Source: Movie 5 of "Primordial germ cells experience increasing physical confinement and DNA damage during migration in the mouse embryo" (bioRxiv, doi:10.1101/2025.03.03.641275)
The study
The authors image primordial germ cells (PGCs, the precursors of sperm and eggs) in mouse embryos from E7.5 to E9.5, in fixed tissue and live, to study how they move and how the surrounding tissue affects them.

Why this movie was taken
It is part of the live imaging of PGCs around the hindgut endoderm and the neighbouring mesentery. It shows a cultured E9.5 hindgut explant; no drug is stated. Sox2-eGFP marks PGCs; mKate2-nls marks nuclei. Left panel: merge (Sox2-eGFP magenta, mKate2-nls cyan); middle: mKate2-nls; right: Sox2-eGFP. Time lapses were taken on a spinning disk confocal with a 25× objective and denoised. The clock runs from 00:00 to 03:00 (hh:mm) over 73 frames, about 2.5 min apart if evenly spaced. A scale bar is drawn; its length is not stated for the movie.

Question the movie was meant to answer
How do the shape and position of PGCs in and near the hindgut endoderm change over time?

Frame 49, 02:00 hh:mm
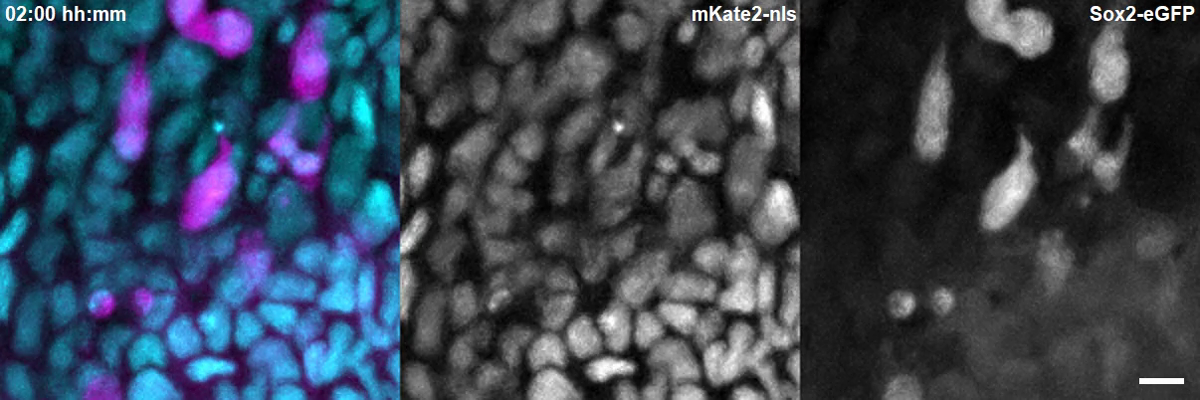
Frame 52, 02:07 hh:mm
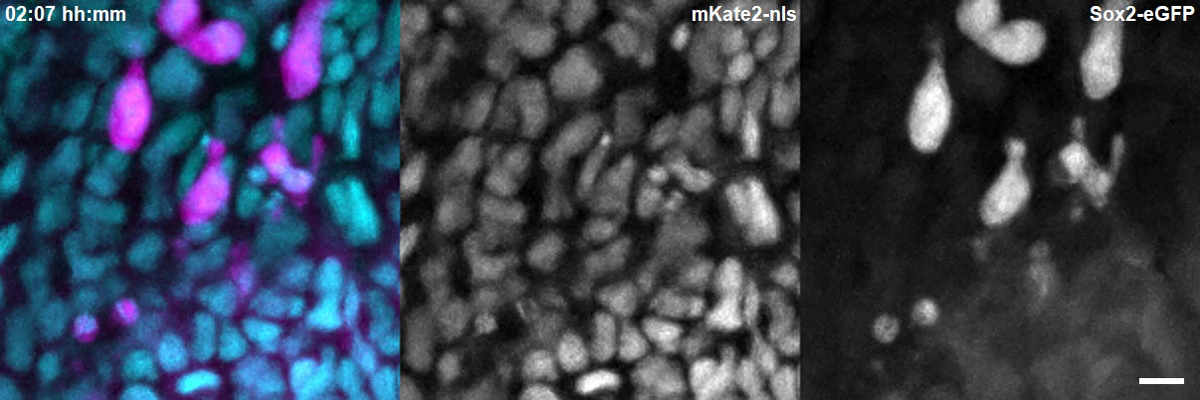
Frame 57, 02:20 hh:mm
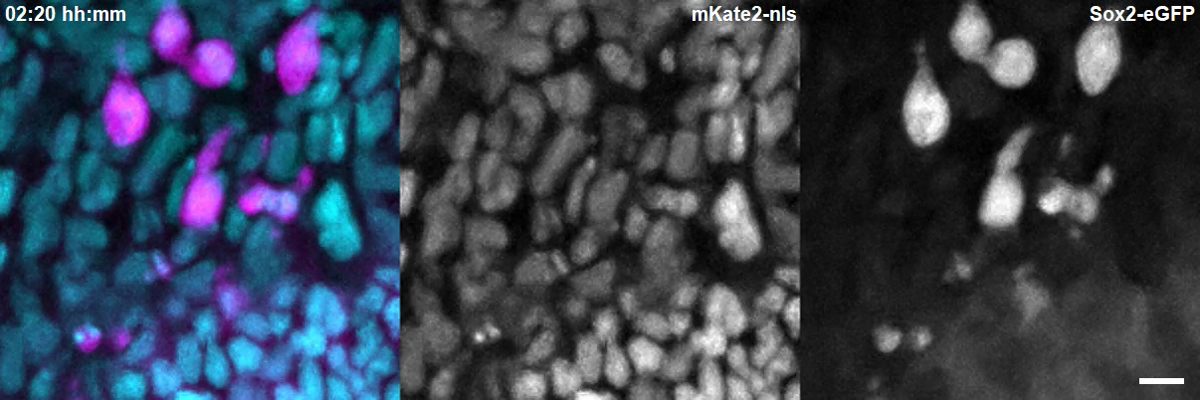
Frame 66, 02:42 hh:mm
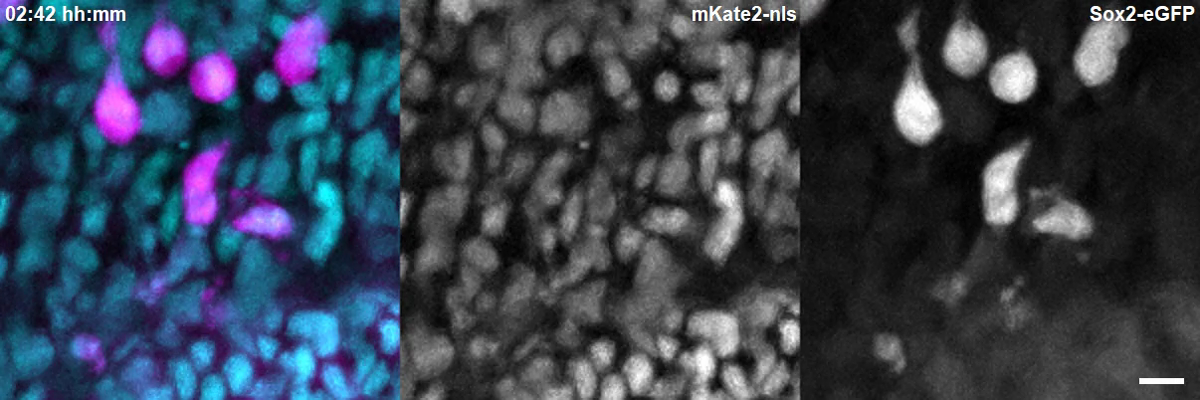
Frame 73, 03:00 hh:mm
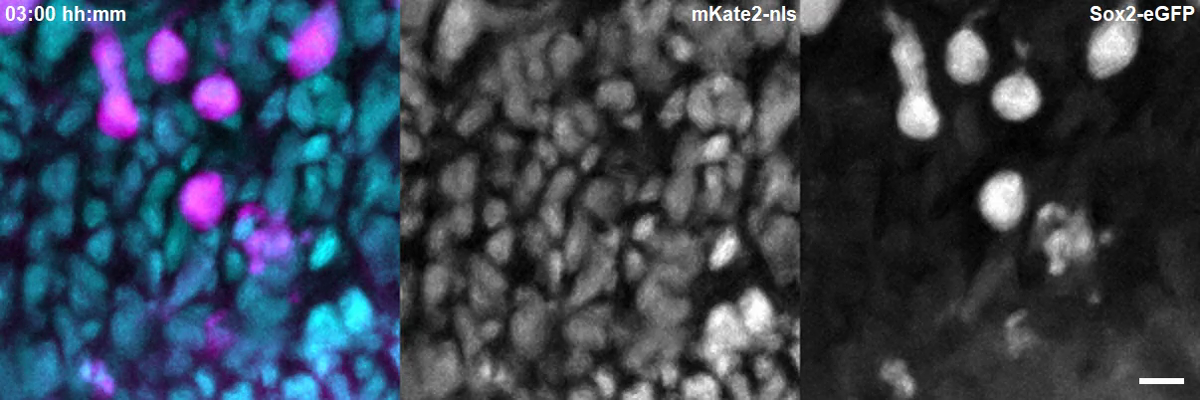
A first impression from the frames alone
After exit, the PGC may thread through a second constriction fixed in the surrounding tissue. Seen: a small knob forms ahead of a neck at 02:07. The neck or shoulder then shifts rearward along the cell until about 02:42, in the same direction as the adjacent mKate2 speck and flank nuclei. The part ahead of it grows, and the part behind it, which has more mKate2 overlap, shrinks. By 02:47-02:52 only a small rear lobe is left behind the waist, and the cell is round by 02:55-03:00. Inference: one external gap swept from front to rear would explain the knob, shoulder, column and final rounding as a single passage, with the nucleus going through late. My notes called these repeated protrusion cycles. If threading is right, confinement in the mesentery shapes the PGC as much as exit from the gut does, and rounding marks release. The speck moves faster than the neck, so the match is only partial.

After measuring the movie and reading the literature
Germ cell's waist is not fixed in tissue
After leaving the gut, one mouse germ cell put out a protrusion, moved its body past a narrow waist into it and rounded up, but the waist moved through the surrounding tissue far more than nearby nuclei did, so it does not mark one fixed gap.

The test the claim needs was run and came out against it. The claim was that a germ cell, having left the gut, threads a second gap fixed in the mesentery. In tissue coordinates the waist of this one cell scatters by 1.6 um; none of 12 somatic nuclei tracked the same way scatters that much (largest 0.96 um). It goes forward 4.1 um by frame 63 and back 3.9 um by frame 68, while six nearby nuclei move at most 1.8 um over f51-63. A synthetic cell pulled through a fixed pinch gives 0.12 um scatter in the same kind of width analysis.

The event itself is real. A knob appears ahead of a neck at 02:07, area ahead of the neck level rises from 49 to 1441 px as the rear falls from 2079 to 421, and the cell ends round. The picture misleads in one respect: the crop follows the cell, so tissue drifts down by 72 px and much of the neck's apparent rearward shift is the cell advancing.

Up to frame 63 the neck moves at about half the cell's speed (residual 0.48 um, against 1.66 for a tissue-fixed line). No body waist is found at frames 64-65, and the late notch may be another feature. Over the whole run the waist does scatter less in the tissue frame than about the centroid, tail or front, but only in 66-77% of block resamples. Some local shaping by the tissue is therefore possible, not shown.

The simplest account is a protrusion-led step: the front extends, then slows, and the body flows in. The front is not fully still (SD 1.1 um; a check corrects a mistyped value behind my earlier 0.7). Why it slows, what narrows the cell, and when the nucleus passes are untested: one plane, no membrane, matrix or myosin label, and the rear mKate2 signal is mixed with a somatic nucleus. A soft, moving constriction and a cell-made neck cannot be told apart.

In Movie 1, one cell protrudes, widens and rounds, without a persistent waist; Movies 6 and 7 cannot test it.

The paper uses this movie for exit only (Fig. 3g-h) and already argues that mesentery confinement deforms germ cells (Fig. 4c; published version). Cells in engineered channels show the same sequence. What remains is one undescribed example of a known behaviour.

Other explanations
(a) One gap fixed in the tissue (first reader): about 0.05. Against, stated first: 0 of 12 nuclei wander as much as the waist; 4.1 um forward, then 3.9 um back; missing at f64-65; a synthetic fixed pinch gave 0.12 um scatter and -0.24 um net, a synthetic half-speed one 0.94 and 2.24 um. These meet the reader's own refutation test, neck moving relative to tissue landmarks. For: whole-run scatter is smaller in the tissue frame, but a block bootstrap gives this in only 77% (centroid), 66% (tail) and 69% (front) of resamples, and in f51-63 tissue-fixed is no better than tail-fixed.
(b) A yielding or moving external constriction: about 0.15. For: somatic nuclei lie at the left flank and, early on, just behind the neck on the right; the neck widens as the body enters. Against: little nuclear signal on the right at neck level later (15-45 at f66-73); no matrix label. Not separable from (c) here.
(c) Cell-made neck or cortical ring: about 0.1. For: moves forward with the cell at half its speed. Against: does not keep its place on the cell; backward move at f63-68. Myosin untested.
(d) Two features joined by eye: likely, and part of the main explanation.
(e) Focus or section change as sole cause: about 0.05. In-plane area falls 12% (f51-73) or 26% (f55-73), so waist depth and the late notch could be affected.

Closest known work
Nearest opened: PMC12998503 (published version, Sci Adv 2026; passages read). Same reporters, cells and general claim, with nuclear aspect ratio higher at E9.5 (in endoderm, exiting, and in mesentery) than at E7.5. It does not, in the passages read, follow a waist in tissue coordinates.
PMC11338266 (passages read): cancer cells in fixed 3D channels protrude, the protrusion widens beyond the channel, the body passes and shape randomises. Same sequence; there the gap is known.
PMC11894099 (passages read): Drosophila leukocyte nuclei deform under confinement in vivo and neighbouring cells yield.
PMC7480866 (passages read): model in which a protrusion adheres and cortical contraction pulls nucleus and cell forward.
PMC12629596 (not opened): transcriptomics of migrating mouse PGCs.
Left as new: only a tissue-registered description of one post-exit step in one cell, and evidence against a fixed gap in it.

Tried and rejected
Fixed-gap test: run, and against the claim. On-screen shift as evidence: rejected, since the window follows the cell. Speck as ruler: rejected. mKate2 overlap as PGC nucleus: rejected as proof.
Choices: segmentation threshold 0.4, because higher thresholds lose the thin front in several frames; tip minima at f62 and f65 excluded.
Weak comparisons: this cell's first exit gave intermittent, multiple minima; Movie 1's cell moved about 28 um with only brief, scattered waists; the left PGC had intermittent necks. None is a known fixed gap, so somatic nuclei and synthetic cells were used as positive controls. The synthetic cell-fixed case failed to run after the fixed and half-speed cases finished.
Cannot be run on this file: 3D gap, membrane, matrix, nuclear envelope or myosin imaging, ablation.

